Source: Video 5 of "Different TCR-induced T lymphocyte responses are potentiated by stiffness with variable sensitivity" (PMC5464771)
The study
The authors place human primary CD4+ T lymphoblasts (effector T cells expanded from blood of healthy donors) on polyacrylamide gels of three stiffness values (0.5, 6.4 and 100 kPa) carrying defined proteins, and test whether substrate stiffness affects several T cell functions.

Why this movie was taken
It is one of six live recordings of T cells on gels, covering the three stiffness values with two coatings: ICAM-1 (an integrin ligand) alone, or ICAM-1 plus anti-CD3 and anti-CD28 antibodies, which stimulate the T cell receptor complex and the co-receptor CD28. Here the gel is 6.4 kPa, with all three proteins. Single panel, transmitted light in greyscale, no fluorescent marker, 10x or 20x objective, in culture medium. Cells were monitored within the first 20-30 min of contact, one image every 5 s. The printed clock is in seconds and ends at 500 s; some frames of the file are repeats. No scale bar is visible.

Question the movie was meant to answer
How do T cells behave on a gel of this stiffness carrying these proteins, in terms of position, movement and shape over time?

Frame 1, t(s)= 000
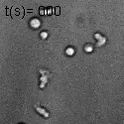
These are effector CD4+ T cells, crawlers that patrol surfaces by gripping ICAM-1 with the integrin LFA-1 while actin polymerises at the front and myosin II contracts the rear. Here the 6.4 kPa gel also carries anti-CD3 and anti-CD28, so each cell receives an adhesive cue and an activating one at once. In other work, T cell receptor signalling raises LFA-1 affinity (PMC5943560). It can stop a cell in a stable, flattened synapse, but arrest is not the rule: resting human CD4+ T cells on glass coated with anti-CD3 and ICAM-1 spent more time in a motile contact, the kinapse (PMC5775504). Because integrins and receptors are both pulled by the actin cytoskeleton, the gel's resistance could alter that response. The movie asks whether cells on this gel migrate, stop or spread.

The population is already mixed at clock zero, which need not be the moment of landing. Four cells are compact, round and strongly refractile, so they stand tall and have probably engaged the gel little; one of them has a slightly pointed side. Three others have broken symmetry: one is bent, and two are elongated and lobed, with faint thin extensions at one end, either leading lamellae or trailing uropods. These polarised shapes suggest adhesion and active cortical actin, but a still frame cannot show direction or speed. The largest round cell may be a bigger blast or one starting to widen.

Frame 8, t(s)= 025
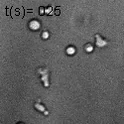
The already polarised cells are remodelling within seconds, while the round cells stay round, so the two adhesive states persist on the same coating. The bent cell draws its lower arm into the body and becomes a triangle with a wide base and one narrow arm. Its weaker refractility suggests that it is flattening, probably as actin-driven protrusion widens its contact while cortical tension pulls in the arm.

The lowest cell's body edges toward its faint extension, and a small knob pinches off behind a narrow neck while staying attached. This favours the extension as the leading side and the knob as a uropod, probably squeezed by myosin II. The other elongated cell keeps its faint, ruffled end nearly in place as its compact end swings sideways, as if anchored at the broad end.

The small round cell loses its pointed side, so that point was transient. No round cell has clearly spread, and no cell has travelled a full body length.

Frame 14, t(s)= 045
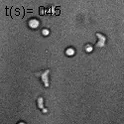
The polarised cells are testing several directions at once, and only one turns a protrusion into movement. The lowest cell swings its body round into line with its former faint extension, which fills into a blunt front, while the knob follows a short way, still attached. This strengthens the front-and-uropod reading: actin probably drives the front as myosin II pulls up the rear.

The cell above it divides its broad end into a thick arm and a thin, faint sheet reaching the other way, probably a lamella. Its compact end now hardly moves, which weakens my idea that the broad end was the anchor; two competing fronts could explain the lack of progress.

The triangular cell hollows on one side and becomes a crescent, so its earlier apparent flattening did not lead to stable spreading.

The small round cell shifts by less than its diameter without elongating. The round cell beside the crescent stays put but shows a dim cap on one side of an unchanged outline, which could be a bleb, an early lamella or uneven contents. The other round cells shift less and in differing directions, so shared stage drift is unlikely; weakly held cells rolling or being nudged is plausible.

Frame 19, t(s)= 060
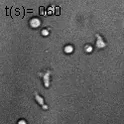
The lowest cell is now crawling: its blunt front sharpens into a taper with a faint tip reaching ahead, and the knob follows by about half its own width, still tethered. This supports the front-and-uropod reading, with actin probably pushing ahead and myosin II hauling the rear.

The cell above it steadily draws in the thin side sheet while its compact end stays put. One of its competing fronts has therefore failed, probably through weak adhesion or loss of actin assembly, but a faint ruffle persists on the other arm and the body has not yet advanced.

The crescent cell refills into a triangle over a nearly fixed, thinning arm. Its mass shifts toward the base, so the arm may be a trailing uropod, though this cell has reversed shape before.

The small round cell sends out a faint bud, either a first lamella or a bleb. The middle round cell glides without elongating, suggesting loose attachment. No cell shows stable, even spreading.

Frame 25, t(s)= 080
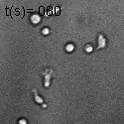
The polarised cells are protruding and retracting without gaining ground, so the lowest cell's start of crawling has stalled. Its front thins into a stalk with a small swollen tip reaching ahead, while the body shortens and stays almost in place. The rear knob shrinks and draws in, probably because myosin II squeezes its contents forward. The tip may grip too weakly to pull the body along.

The cell above it ends in a thin, ruffled fork over a fixed compact rear. I wrote that its side sheet had failed; it instead persists and folds in toward the main axis.

The triangular cell absorbs its arm and grows a fine spike from its base toward the round neighbour, with no clear contact. This weakens the idea that the arm was a uropod.

The small round cell's bud lengthens into a thin process, then fades to a trace, which fits an exploratory protrusion better than a round bleb. The largest round cell slides by over a third of its diameter without elongating, suggesting loose attachment.

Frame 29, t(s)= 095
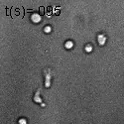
The polarised cells are reorienting or withdrawing their protrusions, still without net travel. In the lowest cell the thin front process swings steadily toward the cell above and thickens into a tapered arm, while the body stays almost in place and the knob remains tethered. A tip that sweeps sideways like this probably never gripped the gel firmly, which supports weak adhesion as the reason crawling stalled.

The cell above draws its ruffled fork into two faint, parallel prongs and keeps its compact rear fixed. The triangular cell pulls in its spike within about 10 s and condenses into a shorter, brighter, notched body; cortical myosin II is probably overcoming protrusion, and this cell is moving away from a flattened shape.

The small round cell loses its process, then glides by over a third of its diameter. The middle round cell shifts similarly, while the round cell beside the triangular one stays put. This rules out shared drift and fits loose attachment, perhaps with local flow.

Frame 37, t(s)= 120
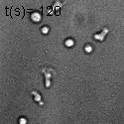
The polarised cells are rebuilding their fronts, and the triangular cell reverses most sharply. From its compact, notched state it sends out a fine spike on the side away from its round neighbour. Within about 15 s the spike thickens into a knobbed arm nearly a body length long, while the opposite side broadens. Its condensation was therefore a pause between protrusions, probably as actin assembly and myosin contraction alternate.

The lowest cell first pulls its tapered process back into an oblong body, then pushes out a blunt arm on the side away from the cell above. The knob edges closer but stays tethered. That full retraction supports weak grip at the tip.

The cell above opens its two prongs into a faint, splayed fan, probably a lamella, and narrows into a waist. Its rear still does not follow, so protrusion remains uncoupled from translocation.

The small round cell glides by about a third of its diameter, with only small, changing corners. No round cell spreads. Another irregular cell with a thin process is partly visible beneath the clock.

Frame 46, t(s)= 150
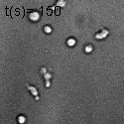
The lowest polarised cell now really crawls, so protrusion and rear retraction have become coupled. Its blunt arm merges with the body into a smooth, tapered form, and over 30 s the body and tethered knob advance together by about a third of the cell's length. The front probably grips well enough, via LFA-1 on ICAM-1, for myosin II to haul in the uropod. The earlier stall was therefore temporary, and the stimulating antibodies have not imposed a lasting stop on this cell. The cell partly under the clock also advances toward its thin process, trailing a small lobe.

The cell above loses most of its fan, and the remaining prong swells into a round lobe behind a neck. The middle enlarges as the fixed rear shrinks, probably by contractile squeezing of contents forward, without net travel.

The triangular cell fills its knobbed arm and becomes a bent rod, redistributing mass more than moving.

The small and middle round cells glide one way and the largest drifts another, while the one beside the bent rod stays put. None spreads clearly.

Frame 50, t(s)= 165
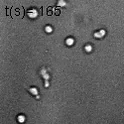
The crawling burst in the lowest polarised cell ends as its front loses ground. Over 15 s the tapered front draws back into a short, wide, more refractile wedge, leaving a faint, thin process pointing ahead, while the tethered knob edges only slightly closer. Rear retraction thus no longer accompanies frontal advance, probably because front adhesions released or actin assembly slowed while myosin II kept contracting. The movement looks intermittent; so short a pause cannot be read as a receptor-induced stop.

In the cell above, the terminal lobe draws back toward the shifting middle and the gap between them narrows, as faint extensions reappear at the tip. The rear barely moves, so protrusion remains uncoupled from travel.

The bent rod shortens from its far end and advances slightly at the other. A cleft divides it into two bright lobes, fitting cortical contraction that thickens the cell rather than spreads it.

The largest round cell glides by about a third of its diameter; the others move much less, and none spreads.

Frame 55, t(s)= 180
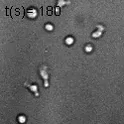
The polarised cells switch from contraction back to protrusion, and the lowest one resumes crawling. Its body and tethered knob advance together by about a third to half a body width, while the thin front process lengthens to a faint, swollen tip. The pause thus lasted only seconds, which supports intermittent traction rather than a receptor-induced stop. The body does not move straight along this process, so other contacts probably carry part of the load.

In the cell above, the terminal lobe and middle fuse into one elongated body with a faint ruffled tip, yet the rear stays fixed behind its neck. The bent rod opens its far lobe into a thin, hooked arm while its mass shifts to the other lobe, probably as actin assembly regains the upper hand there.

The round cell beside it again shows a dim cap, on about the same side as the one seen earlier, after a spell when it was hardly visible. A cap that fades and returns without changing the circular outline fits uneven contents or slight turning better than a lamella. The cell under the clock grows a side arm. No cell spreads evenly.

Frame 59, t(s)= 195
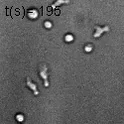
The polarised cells keep redirecting their fronts while holding one end, so shape changes faster than position. The former bent rod shows this best: within about 15 s it puts out a new arm on the side away from its round neighbour, while the earlier hook persists as a short stub. The three-pointed body loses refractility, so it has probably thinned as actin drives protrusion at several sites, though its earlier flattening did not last.

The lowest cell swings its thin process toward the cell above, then stretches into a slender form. Body and tethered knob advance by only about a quarter of a body width, so crawling continues slowly. A swinging process is again probably poorly anchored. The cell above thins and splays its tip into a faint fan, but its rear stays fixed.

The capped round cell holds its place, and its cap remains inside the same circular outline, so there is still no sign of a lamella. The largest round cell, which had glided by about a diameter up to 165 s, has now stopped, partly hidden by the clock; a new adhesion is one possible reason. The small and middle round cells glide by up to about a third of a diameter without spreading.

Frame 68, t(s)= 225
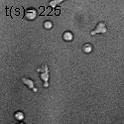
The polarised cells are consolidating or replacing their fronts, and the three-pointed cell does so most clearly. Within about 10 s it absorbs its side points into a straight rod; over the next 10-15 s the end away from the middle round cell widens into a broad head over a narrow tail. One protrusive side has probably outcompeted the others, with myosin II squeezing the tail, but there is little net travel yet.

The lowest cell withdraws the process it had swung toward the cell above and extends a new tip the other way. Body and tethered knob advance by about half a body width, so traction survives a change of front. The cell above splits its fan into two prongs over a still-fixed rear.

The largest round cell stays where it stopped. All cells dim together at about 220-225 s, probably a focus shift. The capped cell's dim zone becomes more distinct only at that moment, and its outline does not widen, so neither this nor the other round cells' dimming is evidence of spreading.

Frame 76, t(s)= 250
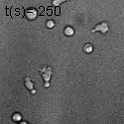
Gripping and protruding are coming apart again in most of the polarised cells. The lowest one stops gaining ground: its tip shortens into a blunt front turned toward the cell above, while the knob swings sideways and pinches off more sharply, still tethered. The cell pivots, probably because frontal adhesions yielded as myosin II kept contracting.

The cell above broadens its prongs into a ruffled, fingered front as its body widens over a nearly fixed rear. The broad-headed cell bends into a hook and reopens its head while its narrow tail holds, and only in the last 5 s do tail and head shift together, as if a rear adhesion released.

The middle round cell glides by half a diameter and becomes slightly angular, and the small one briefly shows a faint spike. The largest has not moved. The capped cell's dim zone stays on one side of an unchanged circular outline; a stable bleb or uneven contents fits this better than a spreading front.

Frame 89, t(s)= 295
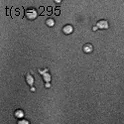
The polarised cells extend and then condense, now converging on the same plan: a rounded body, a beaded rear and changeable fingers in front. The lowest cell elongates into a slender rod with a fingered tip by about 15 s, then bends and thickens that tip, and finally contracts into a spindle with two faint processes ahead. Its body gains about half its width but the knob less, so the neck lengthens: the front is probably pulling again while the rear still holds.

The cell above folds its fan into one side arm, then opens it into a Y as its body rounds over the same fixed rear. The broad-headed cell narrows to a spindle, then shortens into a squared block while its tail swells into a pinched knob. This supports the tail as a uropod, probably squeezed by myosin II.

The capped cell stays in place and circular, but in the last 20 s or so its dim zone begins to swing round the margin. The cell or its contents are probably turning on the spot, which fits internal asymmetry rather than early spreading. The small and middle round cells drift slightly without spreading.

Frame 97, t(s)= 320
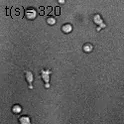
The broad-headed cell rapidly repolarises, its clearest change of axis in some time. Over about 10 s its squared body becomes lobed beside the tail knob, and a new protrusion then grows almost at right angles to the old axis. In the last 10 s most of the mass pours into it, moving the body nearly a body width and reducing the old front to a bead between the new body and the knob. Actin assembly probably won at a new site while myosin II squeezed the old front empty. The knob stays near its former place, so this is redistribution more than whole-cell crawling, though it still fits an anchored rear.

The lowest cell folds its two processes into a blunt front, then sends a thin one away from its neighbour. Its body gains under half a width. The shrinking knob first swings, then follows late. The cell above splays its Y into a crown of fingers over a fixed rear.

The round cell beyond this pair glides by over half its diameter beside an incoming angular cell, perhaps nudged or carried by flow. The capped cell stays circular.

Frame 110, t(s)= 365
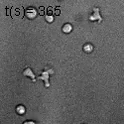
The front and rear of two polarised cells are now moving together, with adhesion shifting between contacts. The broad-headed cell curls into a rounded body as its knob draws in; within about 15 s it sends out a new process ahead and ends three-pointed. Its rear leaves its former place and the whole cell gains about a body width, so the earlier redistribution has become true crawling; the rear adhesion probably released under myosin II tension.

The lowest cell spreads its front into a wide wedge, probably a lamella. Its knob catches up and swings toward the neighbour, shortening the neck. That neighbour turns its crown into a side arm, which reaches close to the knob without clear contact, and a late faint sheet opposite. Its rear stays fixed, so competing fronts still yield no travel.

The capped cell's dim zone becomes patchy while its outline stays circular, so it still shows no sign of spreading. The round cell beyond the pair shifts sideways by nearly half a diameter, but gains no more ground in its earlier direction once its angular neighbour draws off. That favours nudging over a steady local flow.

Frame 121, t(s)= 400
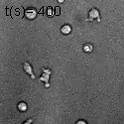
The polarised cells again resolve broad, competing fronts into narrower shapes, but only one converts this into travel. The lowest cell first sends a faint, thin process ahead of its wedge, then pulls the wedge in over about 20 s and becomes a slender spindle. Its front and knob both advance by at least half a body width, so the wide lamella was brief and crawling continues, probably with myosin II narrowing the sides and hauling in the uropod.

The neighbour folds its faint sheet into a crown of short fingers within about 15 s, then withdraws the side arm that had neared the knob. Its rear has not moved, so losing one competing front has not freed it.

The broad-headed cell stretches an arm sideways, then rounds into a dome on short, leg-like projections, with little net travel; cortical contraction probably regained the upper hand.

The capped cell's dim zone is a distinct crescent again in an unchanged circular outline, so it still shows no spreading. The small round cell and the one beyond the pair glide by about half a diameter or more.

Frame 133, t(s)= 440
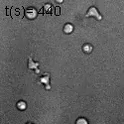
The lowest cell completes another crawling cycle, with its front advancing before its rear. By about 415 s its smooth spindle has pushed out a narrow, ruffled tip while the knob barely moves; side spikes then appear, and over the last 20 s the knob catches up as the body becomes short, broad and many-pointed. Front and knob each gain about half the cell's starting length. Probably the new front gripped first, then myosin II pulled the uropod free. Crawling thus persists on the stimulating coating.

The neighbour gathers its crown into one curved arm by 420-425 s, then pulls back into a bright, compact body under a faint arched process. Contraction probably won; its rear slips slightly backward, so that hold is not absolute.

The broad-headed cell gathers its legs into a thick arm, then bends into an arch with a rear knob, with little net travel.

The capped cell's dim zone becomes patchy inside an unchanged outline. The small cell behind the clock glides by over half its diameter; no round cell spreads.

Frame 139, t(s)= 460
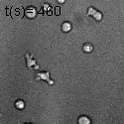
The neighbour finally releases its rear and moves as a whole cell. Over about 15 s its rear bulb swings outward, then shifts forward by at least its own width, and holds by 460 s. Meanwhile the bright, compact body loses refractility, so it has probably thinned, and extends two blunt fingers past the crawler's rear without clear contact. Front traction and myosin II tension probably broke the last rear adhesions, so the rear is a slow-releasing anchor, not a permanent one.

The long-tracked crawler, formerly the lowest cell but now beyond this neighbour, absorbs its side point and then splits its tip into two prongs. Front and knob gain about a knob's width, so crawling continues.

The broad-headed cell unbends into a two-lobed rod as contents fill its former knob, with little travel. That weakens my uropod reading; polarity may be reversing.

The capped cell stays put and circular. The middle round cell glides by about a quarter of its diameter, and none spreads.

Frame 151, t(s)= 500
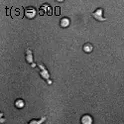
The two tracked crawlers now line up, one behind the other, each with one front and a rear bulb. The leading crawler absorbs its prongs by about 475 s, while its knob moves up by under its own width; the knob then largely holds as a faint, ruffled front keeps advancing, so contraction and protrusion take turns. The follower withdraws its side finger by about 485 s and narrows into a spindle whose single arm ends just short of the leader's knob. Its rear bulb holds again after its one release.

The broad-headed cell empties one lobe into the larger one by about 475 s, rounds up, then sends out a thin, curved arm on the opposite side from 485 s. This supports polarity reversal, probably by myosin-driven contraction followed by new actin assembly.

The middle round cell glides by half a diameter; the capped cell stays circular, and the largest has held its place since about 165 s. Two irregular cells, one with a long arm, enter the field. Over 500 s no tracked cell spread evenly. Among the tracked polarised cells only the follower stayed nearly in place, and it never stopped protruding; stiffness effects need the other gels.

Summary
T lymphoblasts crawl by gripping ICAM-1 through LFA-1, pushing the front with actin and pulling the rear with myosin II, while anti-CD3/CD28 can favour stopping; these molecules are inferred, not seen. Arrest is not the only known outcome: resting human CD4+ T cells on anti-CD3 plus ICAM-1 mostly kept moving (PMC5775504). The starting cells stayed in two broad classes. Polarised cells remade fronts within 5-20 s. The lowest cell stalled after about 65 s, crawled from about 120-150 s, and paused repeatedly as its tethered rear knob caught up late, ending about three cell lengths away. Its neighbour kept protruding while its rear held until about 445-460 s, then held again, with a net shift of only about a fifth of its length. The third cell repolarised at 310-320 s, moved as a whole by 365 s, then reversed polarity near 485 s, ending about one and a half lengths away. Another polarised cell, first under the clock, crawled out of the field. Round cells never clearly spread, but they differed: the small and middle ones glided about three diameters, the largest about one before stopping at about 165 s for the rest of the movie, and the capped one never travelled. Their net travel was broadly one way, but in bursts at different times, while debris on the gel stayed fixed. Much of the third cell's travel, between 250 and 365 s, came while the middle round cell moved little and the largest not at all, so drift alone does not explain it.

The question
The movie answers this partly. On this gel, behaviour is mixed: round cells glide, stop or never move, and polarised cells constantly change shape but travel unequally. Frames at 0, 180, 320 and 500 s show the lowest cell's travel, its neighbour's nearly fixed rear, the persistently round cells and the largest one's stop. No tracked cell spread evenly. The companion recording on the same stiffness with ICAM-1 alone also has crawling cells, and two round cells followed throughout glide by two to three diameters there, one way, with fixed debris; gliding therefore does not require the antibodies. With few cells, a focus shift, possible flow and unknown landing times, receptor-induced arrest cannot be identified, and one recording per condition cannot give the effect of stiffness or stimulation.

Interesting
1. Two round cells held position while others glided: the capped one throughout, the largest after 165 s. They may be adherent, even receptor-engaged, without spreading, or simply unhealthy. The capped cell's dim zone came, went and swung round inside a constant outline, so it is probably internal. Their immobility is clear, the cause is not. Contact-sensitive imaging (interference reflection), a calcium dye and a viability dye would separate these.

2. The neighbour's rear stayed put despite vigorous protrusion, and the lowest cell's knob repeatedly lagged. On ICAM-1, LFA-1 adhesiveness is known to be lower at the rear, and effector uropods are often detached (PMC8058417), so a rear held for over 400 s is unexpected. The antibodies may hold it, or opposing fronts may balance. I am moderately confident in the holding and unsure of the mechanism. Traction force microscopy, labelled LFA-1 and myosin inhibition could test it; rear-hold times on ICAM-1 alone would show whether stimulation slows release.

3. The most mobile crawler travelled broadly the way the round cells glided. Weak flow could carry it, but under strong imposed flow CD4+ T cells on ICAM-1 mostly crawl upstream (PMC6527389), and the round cells moved out of step, so guidance by flow is doubtful. Chance, or a push from neighbours for some round cells, remains possible; confidence is low with one strong crawler. Tracer beads would measure flow, and a sealed chamber or reversed flow would test guidance.

